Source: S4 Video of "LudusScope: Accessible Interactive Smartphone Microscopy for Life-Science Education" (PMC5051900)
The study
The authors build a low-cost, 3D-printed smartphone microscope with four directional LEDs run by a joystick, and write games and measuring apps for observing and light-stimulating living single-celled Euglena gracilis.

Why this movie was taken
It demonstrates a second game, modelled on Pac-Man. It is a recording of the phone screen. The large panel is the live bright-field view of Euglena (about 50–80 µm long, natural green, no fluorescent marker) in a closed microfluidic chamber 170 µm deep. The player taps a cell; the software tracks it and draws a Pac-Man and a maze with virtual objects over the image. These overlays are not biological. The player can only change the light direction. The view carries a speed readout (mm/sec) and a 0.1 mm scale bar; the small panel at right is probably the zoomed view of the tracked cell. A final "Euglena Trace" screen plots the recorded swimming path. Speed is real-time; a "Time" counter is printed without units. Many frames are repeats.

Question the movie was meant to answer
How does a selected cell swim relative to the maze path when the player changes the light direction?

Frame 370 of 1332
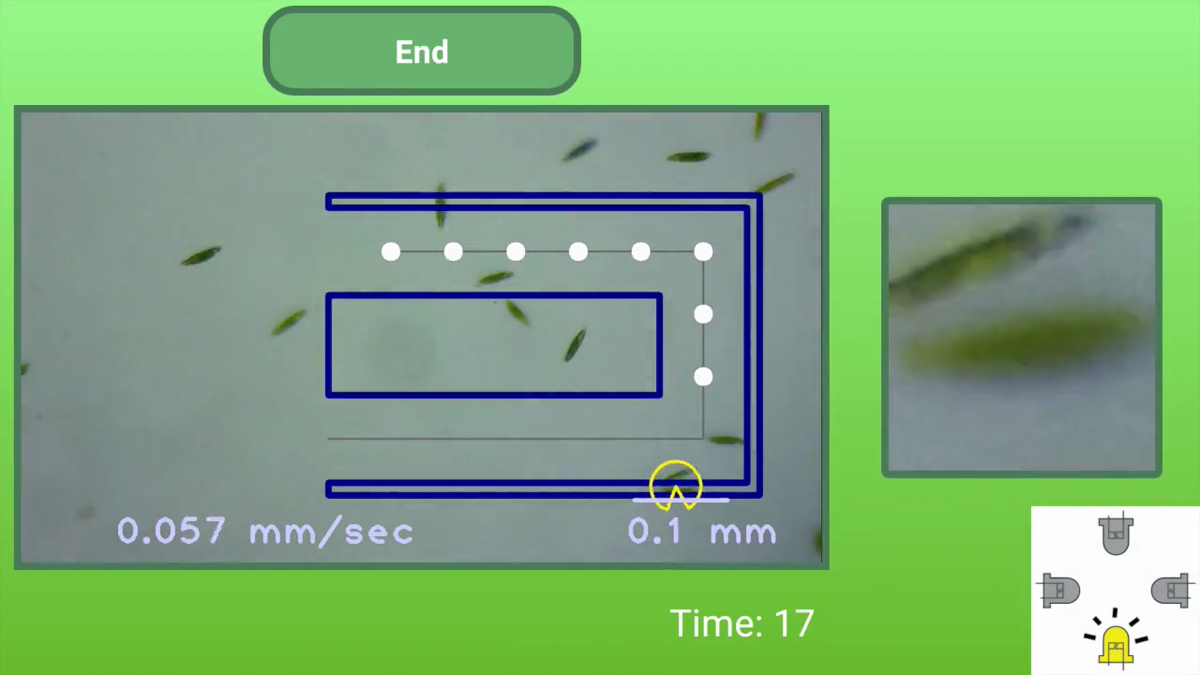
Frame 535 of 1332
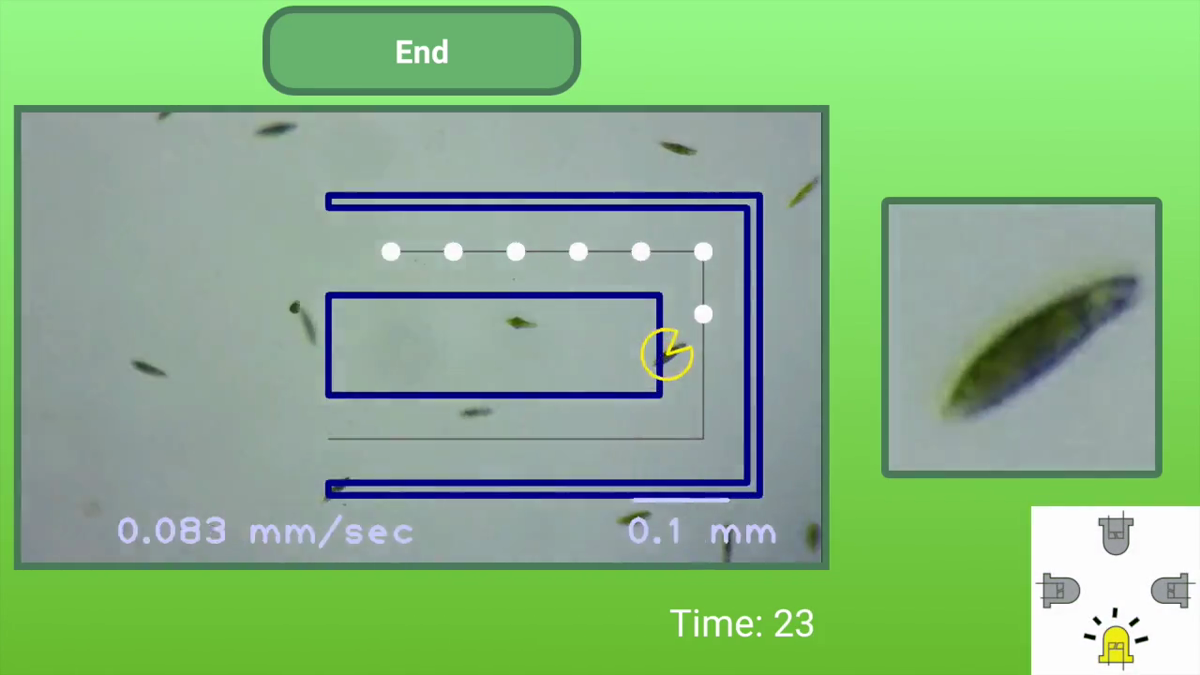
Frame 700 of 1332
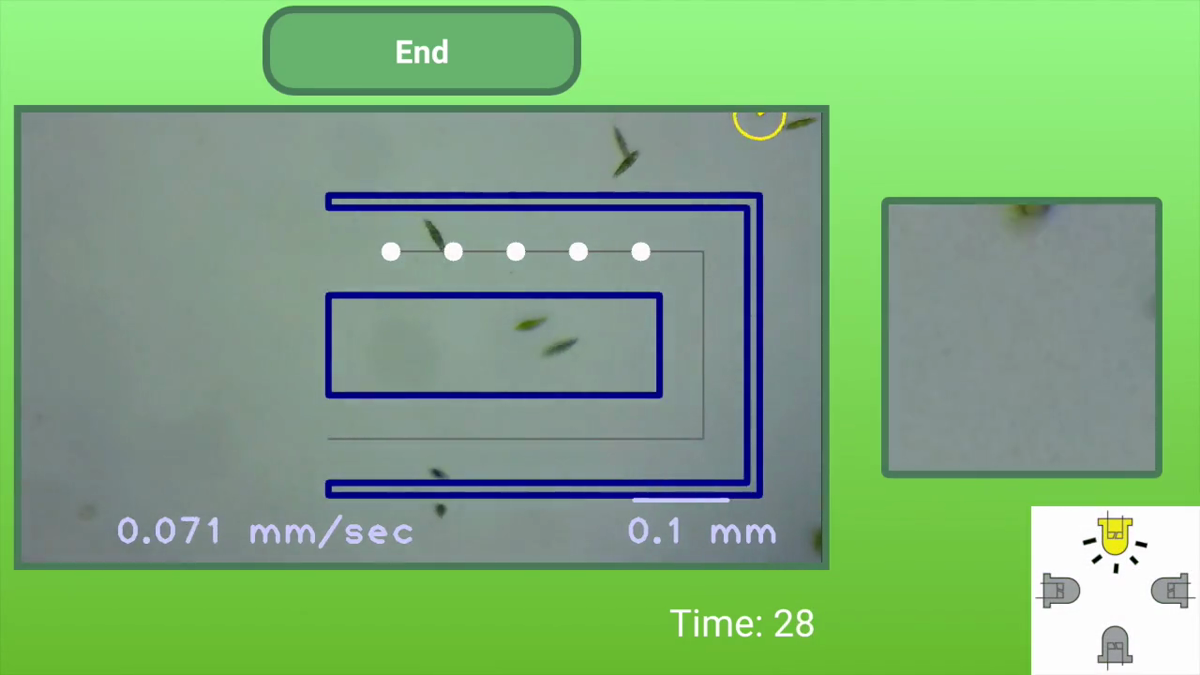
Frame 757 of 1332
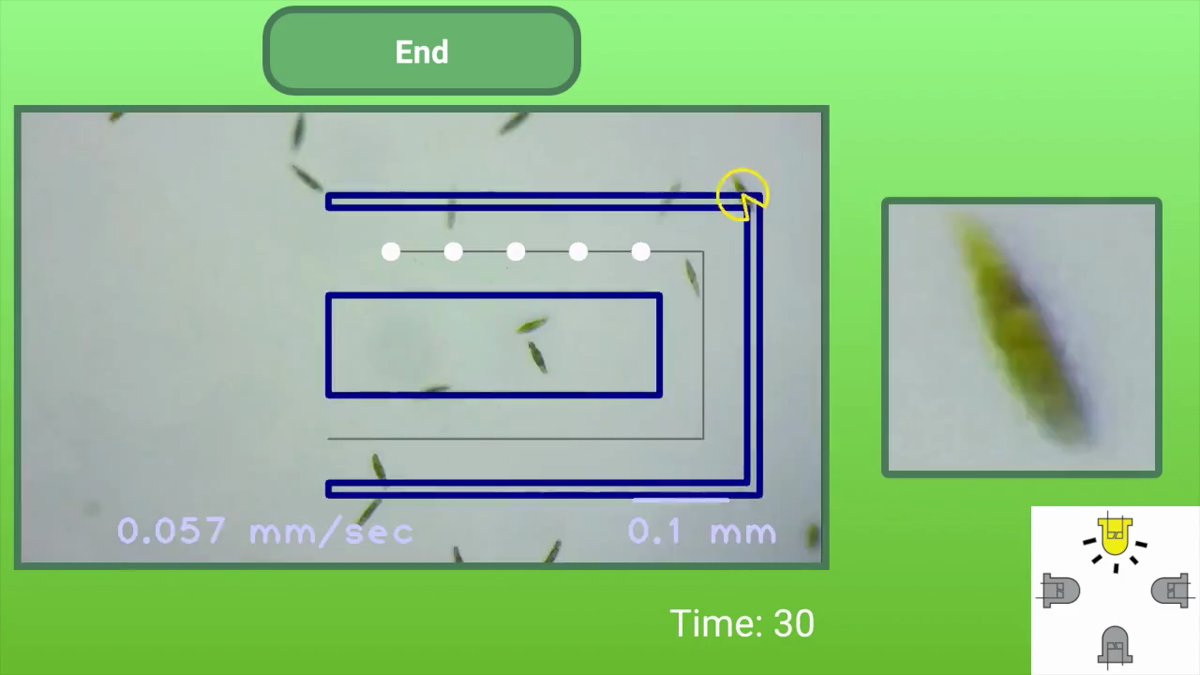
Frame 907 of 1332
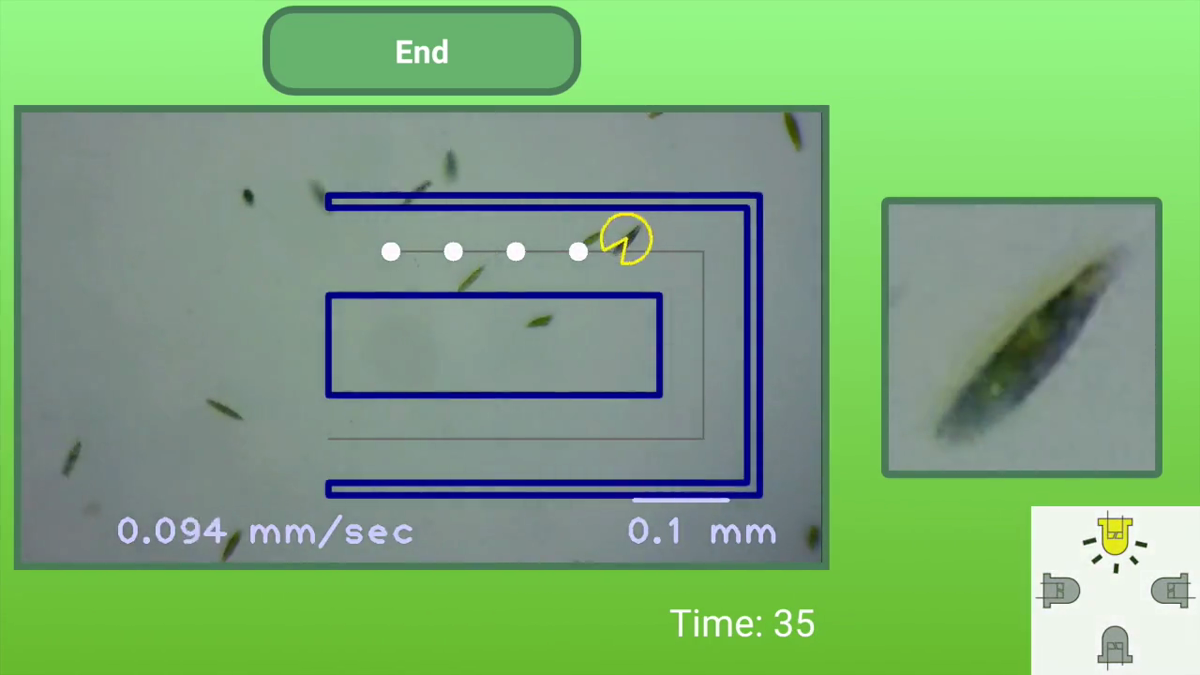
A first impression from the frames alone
A compact, round-looking swimmer apparently crosses the field at nearly normal speed without becoming a spindle. A small dark dot at the left in frames 415, 453, 491 and 529 to 535 advances steadily rightward, by about 0.2 mm in 4 s (my estimate from the scale bar). A similar dot lies on the continuation of this course near the inner box at 566 and 604, then moves down through 642, 679, 700 and 717 at roughly 0.07 mm/sec. The notes usually read compact profiles as end-on cells, but an end-on cell should travel mainly in depth and should not keep translating sideways. It could be a contracted cell still swimming with its flagellum, a small or freshly divided cell, or another organism. If it is one object, it runs away from the left LED, bends from moving toward the right LED to crosswise after that lamp appears, and then runs away from the top LED, which would be a good light response. Identity across the sampled frames is inferred, and it overlaps a spindle at 679.

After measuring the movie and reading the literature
One stubby green cell swims at normal speed
One short, angular green cell, about 15 micrometres long where its spindle-shaped neighbours are about 40, crosses the view in about 12 seconds at a speed within their range and is never seen to stretch out.

What cannot be tested comes first: this is one object in one of five movies examined, no flagellum is visible, its species is unproven, and contraction was never seen.

Most Euglena here are spindles about 37-43 µm long by the scale bar. One body is not. It enters at the left edge at frame 370, crosses the open field, passes over the inner box, turns down and leaves at the bottom at about frame 724. The first reader's guess that the scattered dots are one object holds up: 103 of 119 decoded frames contain it. An unaided linker held it for 53 detections; joins at maze lines and at a spindle crossing rest on the montage.

It measures about 15 x 12 µm. It is not a round ball: triangular, pear-shaped and notched profiles follow one another. Its net speed of 51-61 µm/s lies within the range of eight tracked spindles. A 1.8 Hz rhythm in the first half suggests rolling, but is absent in the second half and has no spindle control.

A spindle seen end-on can look as small and as pale. Four other compact moving fragments occur, spanning up to 1.9 s with gaps, none above eight detections. Duration and geometry argue against end-on travel: moving sideways at this speed would mean about 2 mm of depth in a 170 µm chamber. Drift is unlikely by eye only; flow was not measured.

The best reading is a short-shaped or small Euglena swimming at ordinary speed. Absorbance is about 0.37 of same-frame spindles, lower than end-on spindles usually fall relative to themselves, and estimated volume is about half. Both lean toward a small cell, or another green flagellate, rather than a full-sized contracted one, but neither decides.

The claimed good light response is not upheld. Two of four lamp phases fit moving away; under the bottom lamp it moved mostly sideways and under the right lamp partly toward the lamp. The turn downward preceded the right-lamp icon. Five neighbours under the left lamp did not move away from it either.

No match was found in S3, S5, S8 or S9, though sensitivity there was not tested. The source text passages, Fig 3 (which shows this game) and S1 Disc do not mention it. Nearly spherical E. gracilis are well known and shortened motile cells after acclimation are described. What is left as new is one compact swimmer followed for about 12 s: a minor case of known shape variation.

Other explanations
1. Another small green flagellate from the culture, about 22%. For: small, low OD, never a spindle. Against: culture sold as E. gracilis; colour and speed match. Not excluded.
2. End-on normal spindle, about 5%. For: the absolute OD (41-52) overlaps end-on moments of spindles (about 35-67); four other compact moving fragments exist in the main movie, 6-8 detections each, spanning 0.5-1.9 s. Against: this object's longest unaided run is 53 detections over 5.3 s; four tracks with foreshortened spindles stayed under 25 px for only about 0.1-0.4 s (alternate detections printed). A 40 x 10 µm cell showing 15 µm lies within about 16 degrees of the optical axis, so moving 55 µm/s sideways along its own axis means about 190 µm/s in depth, about 2 mm in 12 s, in a 170 µm chamber (calculation; assumes travel along the long axis).
3. Different objects joined, about 5%. Against: montage. For: joins at maze lines and the spindle crossing are by eye.
4. Drift or carried debris, about 3%. Against, by eye only: a stuck cell in the inner box stays in place and neighbours move in other directions. Flow was not measured.
Freshly divided daughter: less likely, because division is lengthwise.
Small versus contracted cell: not resolved; OD and volume lean to small.

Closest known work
Nearest: PMC5589772 (opened by passages): E. gracilis ranges from nearly spherical (aspect ratio 1) to elongated (>5), under circadian, metabolic, cell-cycle and chemical control. Same: compact cells are normal. Differs: cells carried by channel flow; no free swimming of compact cells in the passages read.
PMC13413957 (opened by passages): salt- or serum-acclimated cells become shorter, in serum rounder; motile ones keep negative phototaxis at reduced speed. Near-spherical cells are filtered out. Same: shorter motile cells. Differs: stressed media, population means.
PMC5325543 (opened by passages): four motion types under blue light; no compact-shape class in the passages read.
Left as new: only one compact object, of unproven species, followed at ordinary speed for about 12 s.

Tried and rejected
OD as a test of cell size: low for the compact body, but end-on spindles also lose OD, so it leans to a small cell without deciding. Fully automatic linking over the whole path failed at 532 and at the maze lines; anchored search was used. Light-response comparison: only 5, 3, 1 and 0 spindle tracks per lamp phase, and the left-lamp spindles did not move away from the lamp. Roll rhythm: not significant in the second half, no spindle control. S9: the first run gave no output, repeated at every third frame. My earlier wording that other compact moments last only a fraction of a second is withdrawn: linked fragments span up to 1.9 s with missed frames. Not run, no calls left: flow measurement, spindle rhythm control, remaining movies.

